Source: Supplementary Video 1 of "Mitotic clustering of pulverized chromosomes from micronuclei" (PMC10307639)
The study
The authors use human DLD-1 cells in which doxycycline and auxin (DOX/IAA) replace the centromere protein CENP-A with a mutant that inactivates the Y chromosome centromere but not the other centromeres. They label the Y chromosome and follow it through cell division in living cells.

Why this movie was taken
It tests the labelling and the centromere inactivation together. It appears to be the movie of the time-lapse figure in which cells had DOX/IAA for 2 days. Green is sfGFP fused to an antibody fragment that binds a dCas9-SunTag targeted to the DYZ1 repeats on the long arm of the Y chromosome, so the labelled Y appears as a bright spot; the sfGFP carries a nuclear localization signal, and unbound protein gives diffuse green. Red is H2B-mCherry (chromatin). Single panel, maximum-intensity projection of 11 planes 0.5 µm apart, 60x objective. Images were taken every 5 min; playback is stated as 15 min per second. No clock or scale bar is visible in the frames supplied.

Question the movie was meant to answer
How does the labelled Y chromosome behave, and where does it end up, when a cell with an inactivated Y centromere divides?

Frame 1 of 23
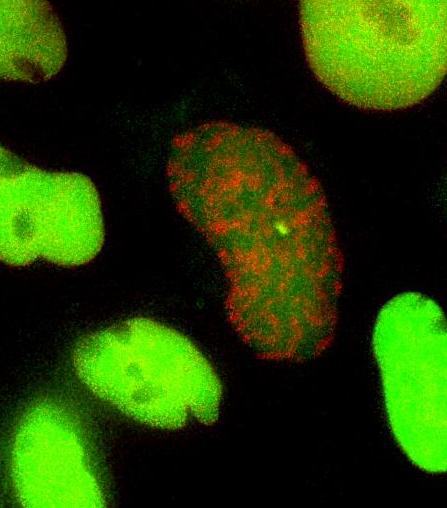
The central DLD-1 cell is in prophase, about to divide with a Y chromosome whose centromere has probably been disabled. Its H2B-marked chromatin has condensed into short, thread-like clumps, many lying against the nuclear edge. The NLS-tagged sfGFP still fills the spaces between them and stops at that edge, so the nuclear envelope has not yet broken down. The Y appears as one compact sfGFP focus inside the nucleus, where the dCas9-SunTag array on DYZ1 gathers the antibody fragment; its slightly elongated shape could reflect paired sister chromatids, but this is not resolved.

Normally, CENP-A specifies where each kinetochore assembles. Sister kinetochores attach to microtubules from opposite poles, align the chromosome at the metaphase plate, and carry one chromatid to each daughter. Here the CENP-A mutant should leave the Y without a working kinetochore while the other chromosomes keep theirs, so the test is whether the Y alone fails to align and segregate. The frame cannot show the centromere defect itself.

The neighbouring cells are in interphase, with smooth nuclei and darker areas that are probably nucleoli. They hold much more unbound sfGFP, which can hide a Y focus, and several lie only partly in view; the central cell's low expression makes its Y easy to trace.

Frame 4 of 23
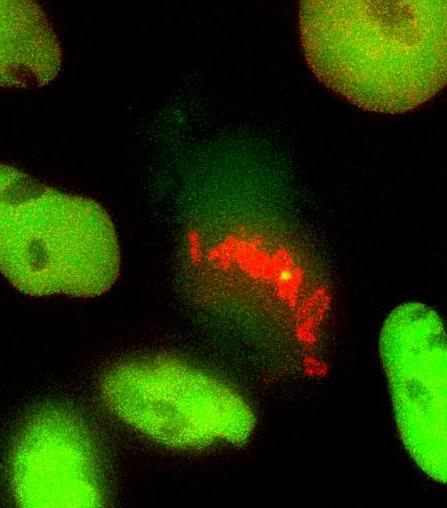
The cell has gone from prophase to late prometaphase in about 15 minutes, and the Y has so far travelled with the other chromosomes. The nuclear envelope broke down within the first 5 minutes, letting the NLS-tagged sfGFP spread through the cytoplasm. The chromosomes then formed an arch around a chromatin-poor area, probably the forming spindle, and have since drawn into a narrower, curved plate. Kinetochore-microtubule attachments normally drive this gathering. A few chromosomes sit apart at the plate's ends; they may still be aligning, or links to them may lie outside the shallow stack, since mitotic cells round up and become taller.

The Y remains a single focus overlapping the plate, so sister separation is not visible. This position does not prove a working centromere: chromokinesins can push chromosome arms toward the spindle equator, neighbours may carry the Y along, some kinetochore function may remain, or projection may superimpose it. Anaphase will be the more telling test.

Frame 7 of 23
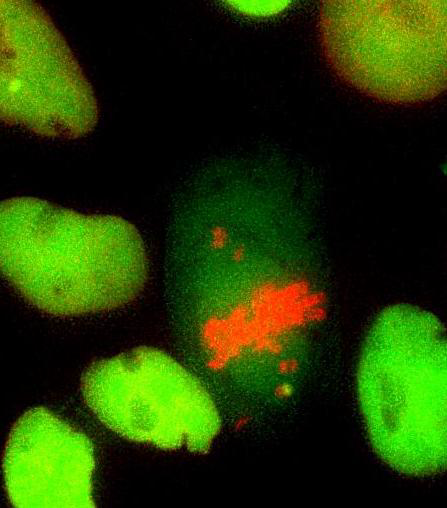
The cell is now near metaphase, with most chromosomes gathered into a broad plate but the Y outside it, on one polar side. The sfGFP focus still overlapped the chromosome mass 10 minutes ago, then appeared clear of it and has since moved farther away. It sits at one edge of a small H2B-marked body, as expected if DYZ1 marks only part of the Y's long arm.

A failed kinetochore would leave the Y without stable attachments to hold it at the equator. However, the plate also changed orientation, so the Y may already have been off the plate and hidden by projection. Nor is it alone: several unlabelled chromosomes lie on both sides of the plate. They may be congressing late or have weakened kinetochores, so misalignment alone does not prove a Y-specific defect. Any with unattached kinetochores should delay anaphase through the spindle checkpoint.

One interphase neighbour, now more fully in view, shows its own compact sfGFP focus, so a labelled Y can be seen even against much unbound protein.

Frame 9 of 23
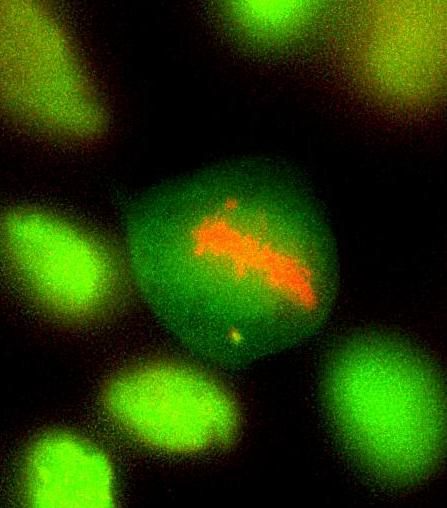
The cell has reached a tighter metaphase, and the Y is now the only chromosome clearly far from the plate. The unlabelled chromosomes near the poles are no longer seen there after 10 minutes, apart from a small H2B body close to one end of the plate. Most were therefore probably congressing late on working kinetochores, although the imaged planes have shifted upward through the cell (its flatter neighbours are now blurred), so some could have left the stack.

The plate has swung to a new angle, probably because the spindle rotated, yet the Y remains on one polar side, about as far from the plate as before. This persistence strengthens the case for a Y-specific attachment failure, but a polar Y with a partly working kinetochore could look the same. Its DYZ1 signal is still one focus, so sister separation is not visible. The plate has not split, and the spindle checkpoint may still be holding back anaphase.

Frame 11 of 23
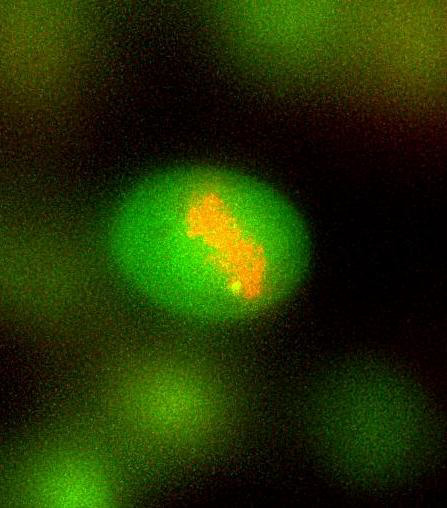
The Y has come in from its polar position to the metaphase plate, while the sister chromatids of the other chromosomes are still held together. Its DYZ1 focus roughly halved its distance from the plate in 5 minutes, then came up against the edge near one end in the next 5. The plate also turned, so spindle rotation and tilt could account for part of this approach in projection.

The position I called persistent was therefore temporary, which weakens the case for complete attachment failure. Chromokinesins could have pushed the Y's arms toward the equator without a kinetochore, but a partly working kinetochore could also have brought it in late. Proximity does not show bipolar attachment: the Y lies to one side of the plate and remains a single focus.

About 45 minutes after envelope breakdown, the plate has not split, consistent with checkpoint signalling that the movie does not report. The imaged planes appear to have moved higher still, so chromosomes lower in the cell could be missed.

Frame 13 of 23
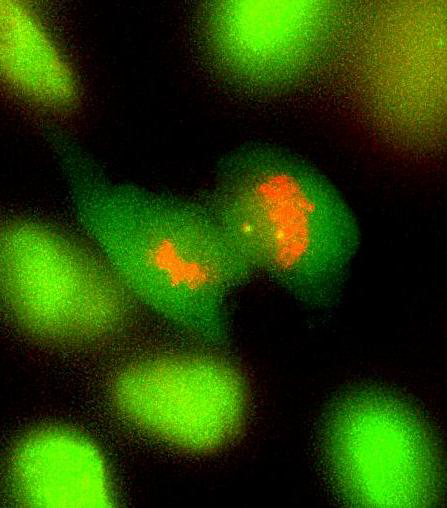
The cell has completed anaphase and is dividing in two, but both visible Y signals lie in the same daughter. Within 5 minutes, kinetochore-microtubules pulled the other sister chromatids apart, with arms trailing; the Y lagged behind one set, near the furrow. A second small H2B-marked body lay beside it with at most a faint sfGFP signal, so the Y sisters may already have been apart. Five minutes later, two DYZ1 foci are resolved in that daughter: one at the inner edge of its chromatin, the other in the cytoplasm toward its sister, on a small H2B-marked body of its own.

Separase cuts cohesin whether or not a kinetochore works, so these are probably Y sisters that came apart but were not pulled to opposite poles. This strengthens the case for centromere failure over late but normal attachment. A broken DYZ1 array could also give two foci, and a focus in the other daughter could lie outside the stack.

An unlabelled chromosome also trailed into the midzone in anaphase and is no longer separate, so delay alone was not Y-specific. Unbound sfGFP has not visibly reaccumulated around the chromatin, suggesting that nuclear import has not resumed. The outlying Y is poorly placed to join the main nucleus, but no enclosed micronucleus is visible.

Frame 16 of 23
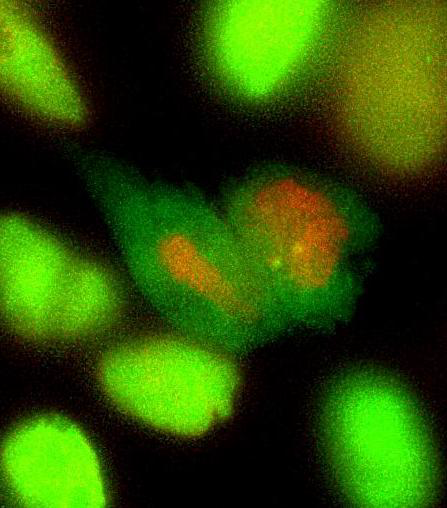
Both daughters are leaving mitosis, and both visible Y signals remain in one of them. Their chromatin has spread and its H2B signal has dimmed by about a third over 15 minutes, as expected when chromosomes decondense after Cdk1 activity falls. One daughter's chromatin is broad and curved, the other's is a narrow band, probably views of the mass at different angles. The daughters are spreading back against each other, but abscission cannot be seen.

The outlying Y came close to its partner within 5 minutes, then separated again. Cell reshaping or rotation in projection could explain this; with no kinetochore pulling it, the Y may also drift passively. One focus now overlaps the main chromatin, while the other sits just outside its sister-facing edge on a small H2B-marked body of its own. This chromatin left apart from the main mass favours a micronucleus, but nothing yet shows an envelope around it.

The other daughter still shows no focus, strengthening the case for two-to-none segregation. NLS-tagged sfGFP is still not clearly concentrated in either nucleus, so restored import, and thus a sealed envelope, remains undemonstrated.

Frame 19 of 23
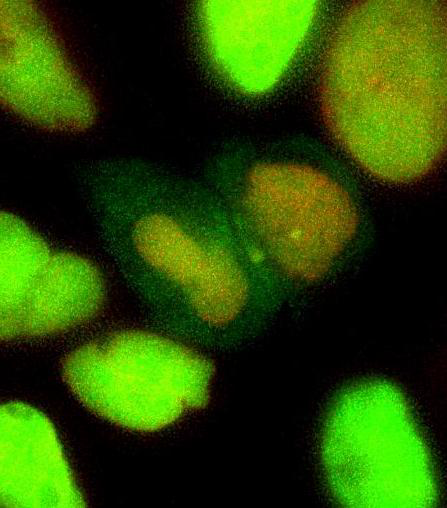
Both daughters are rebuilding working interphase nuclei, and one Y copy has been left outside them. NLS-tagged sfGFP now fills both chromatin areas as the cytoplasm dims, so nuclear import has resumed through largely sealed envelopes. The two keep pace: relative to its own cytoplasm, nuclear sfGFP goes from about equal to roughly twofold in both daughters over 15 minutes. An apparent early lead of the daughter without a Y focus came when its sister's nucleus was blurred. Both nuclei also swell and their H2B signal evens out, as expected when import accompanies chromatin decondensation.

One DYZ1 focus lies within a main nucleus. The other sits in the cytoplasm near the border between the daughters. Each focus was lost or nearly so in one intervening frame as the focal plane shifted, so they probably lie at different heights.

The stray Y still carries its own small H2B-marked body, so a mass of chromatin, not just a DYZ1 spot, has been excluded from the reformed nucleus. This strengthens the case for a micronucleus, although an envelope around it is not shown. A thin sfGFP-poor line, probably the border between the two cells, runs between the stray Y and the elongated nucleus. This places the Y on the rounder daughter's side and supports two-to-none segregation, subject to overlap in projection.

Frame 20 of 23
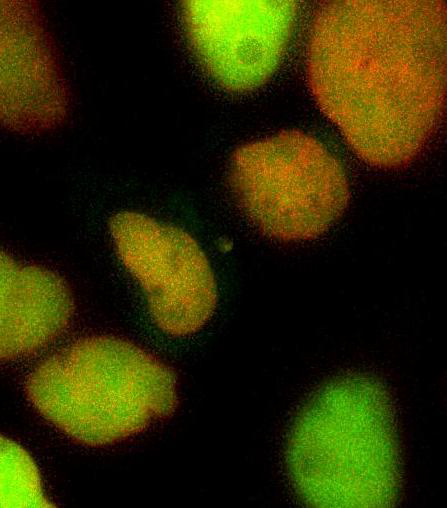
The stray Y now looks more like a true micronucleus. The H2B-marked body already present at the stray focus has become a distinct, small, round body between the daughter nuclei, carrying diffuse sfGFP with a brighter DYZ1 spot to one side. This is what chromatin packaged in its own envelope would look like. Its diffuse sfGFP is a little under half that of the main nuclei but clearly above the cytoplasm, which would suggest some import; still, the body is too small to prove a sealed membrane, and micronuclear envelopes are often fragile in other studies.

The main nuclei have kept most of their sfGFP while the cytoplasm has darkened much more, so import has probably continued. Interphase neighbours also lost a third to more than half of their sfGFP signal in this one step, and the daughter nuclei moved apart by about a quarter, so part of the change is imaging and the gap between these images may have been longer than usual. Dark patches in the elongated nucleus are probably re-forming nucleoli.

The Y focus in the rounder nucleus is fainter but still discernible, so this copy has not been lost. The micronucleus lies nearer the elongated nucleus, but distance to a nucleus does not settle which cell holds it; it sits at the edge of that cell's cytoplasmic haze, compatible with the rounder daughter's side of the border.

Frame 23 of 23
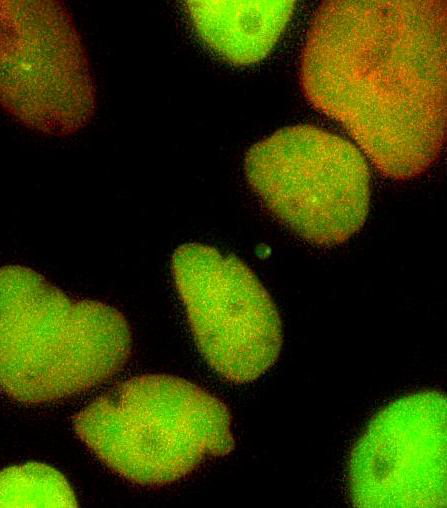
Both daughters are settling into interphase, with one Y copy in the rounder nucleus and the other in a micronucleus. The main nuclei keep enlarging and their cytoplasmic haze fades, so they are probably still importing or retaining NLS-tagged sfGFP. Their own sfGFP rose for 10 minutes and then levelled off, but some neighbours brightened too, so that rise is partly refocusing.

The Y focus in the rounder nucleus is clear throughout these 15 minutes, confirming that this copy stays inside it. The micronucleus stays small and round, with diffuse sfGFP filling it and the DYZ1 spot at its edge. Its diffuse signal holds at a little under half that of the main nuclei, far above the cytoplasm. Holding that soluble protein for 15 minutes suggests an envelope that imports and has not ruptured, although binding to dCas9-SunTag could contribute. In RPE-1 cells, almost all micronuclei are able to import protein (PMC8605325).

The micronucleus has kept its place, still nearer the elongated nucleus, which shows no focus. As the haze faded, a faint gap still separated the micronucleus from the elongated cell's cytoplasm. Together with the Y's position during cytokinesis, this favours ownership by the rounder daughter, and so two-to-none segregation with one copy micronucleated, though no membrane marker proves it. This fits a Y centromere defect, but one division cannot prove it. Later rupture or DNA damage, known from other micronuclei, is not shown.

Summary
A chromosome segregates when its two sister kinetochores attach to microtubules from opposite poles. In this DLD-1 cell, the CENP-A mutant should deprive only the Y of that attachment. The cell started in prophase (0 min), and its nuclear envelope broke down within 5 min. By 30 min most chromosomes had formed a plate, while the Y and several unlabelled chromosomes lay off it. At 40 min only the Y was still clearly far away; by 50 min it had reached the plate's edge. Anaphase followed by 55 min: the other sister chromatids parted, but the Y lagged near the furrow. At 60 min two DYZ1 foci lay on the same side of the division, the outer one on its own small H2B-marked body. Both daughters resumed nuclear import together by 85 to 90 min, with one Y focus inside the rounder nucleus and the other, still on its own chromatin, left in the cytoplasm. From 95 to 110 min the stray copy occupied a small round body with H2B and diffuse sfGFP, very probably a micronucleus.

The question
The movie answers this for one cell. The labelled Y misaligned (frames 7 and 9), approached the plate late (frame 11), then lagged in anaphase. Its probable sisters separated from each other but were not drawn to opposite poles (frame 13). One ended in a main nucleus and the other in a probable micronucleus (frames 19 to 23). Both stayed on the rounder daughter's side of the division from frame 13, and in frame 19 the probable cell border ran between the stray Y and the other nucleus. Two-to-none segregation is therefore favoured, although projection and the lack of a membrane marker leave one-to-one possible. The movie shows neither CENP-A nor kinetochores and has no untreated control. One division cannot establish that centromere inactivation was the cause or how often this happens.

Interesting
1. The Y reached the plate after at least 20 min on a polar side, and anaphase followed within 10 min. Chromokinesins could have moved it, since they push kinetochore-free chromosome fragments away from the pole in other human cells (PMC5372006), or some kinetochore function may have remained; perhaps its own checkpoint signal delayed anaphase. Confidence is low, because the spindle rotated. Live CENP-C and Mad1 with labelled Y, with and without chromokinesin depletion, would test this.

2. Two probable Y sisters in the same daughter met different fates. At 60 min one lay against the main chromatin and was later inside the nucleus; the other lay apart, came close to its partner at 65 min, yet stayed out. Contact with the main chromatin while the envelope re-forms may decide capture, rather than the centromere defect they share. Confidence is low, since this is one pair seen in projection. Live imaging of an early envelope marker, such as BAF, with labelled Y and a membrane marker in many divisions would test this.

3. The micronucleus held diffuse sfGFP for 15 min at a steady level, a little under half that of the main nuclei, with DYZ1 at its edge. It may have imported protein early but less effectively, as expected if it has fewer nuclear pores, which are often depleted in micronuclei (PMC7289584); this heterochromatin may also be tethered to its envelope. Confidence is moderate for the retention, but low for import and tethering because SunTag binding, small size and projection could contribute. An independent NLS reporter, photobleaching, and lamin B1 staining with three-dimensional Y FISH would test this.

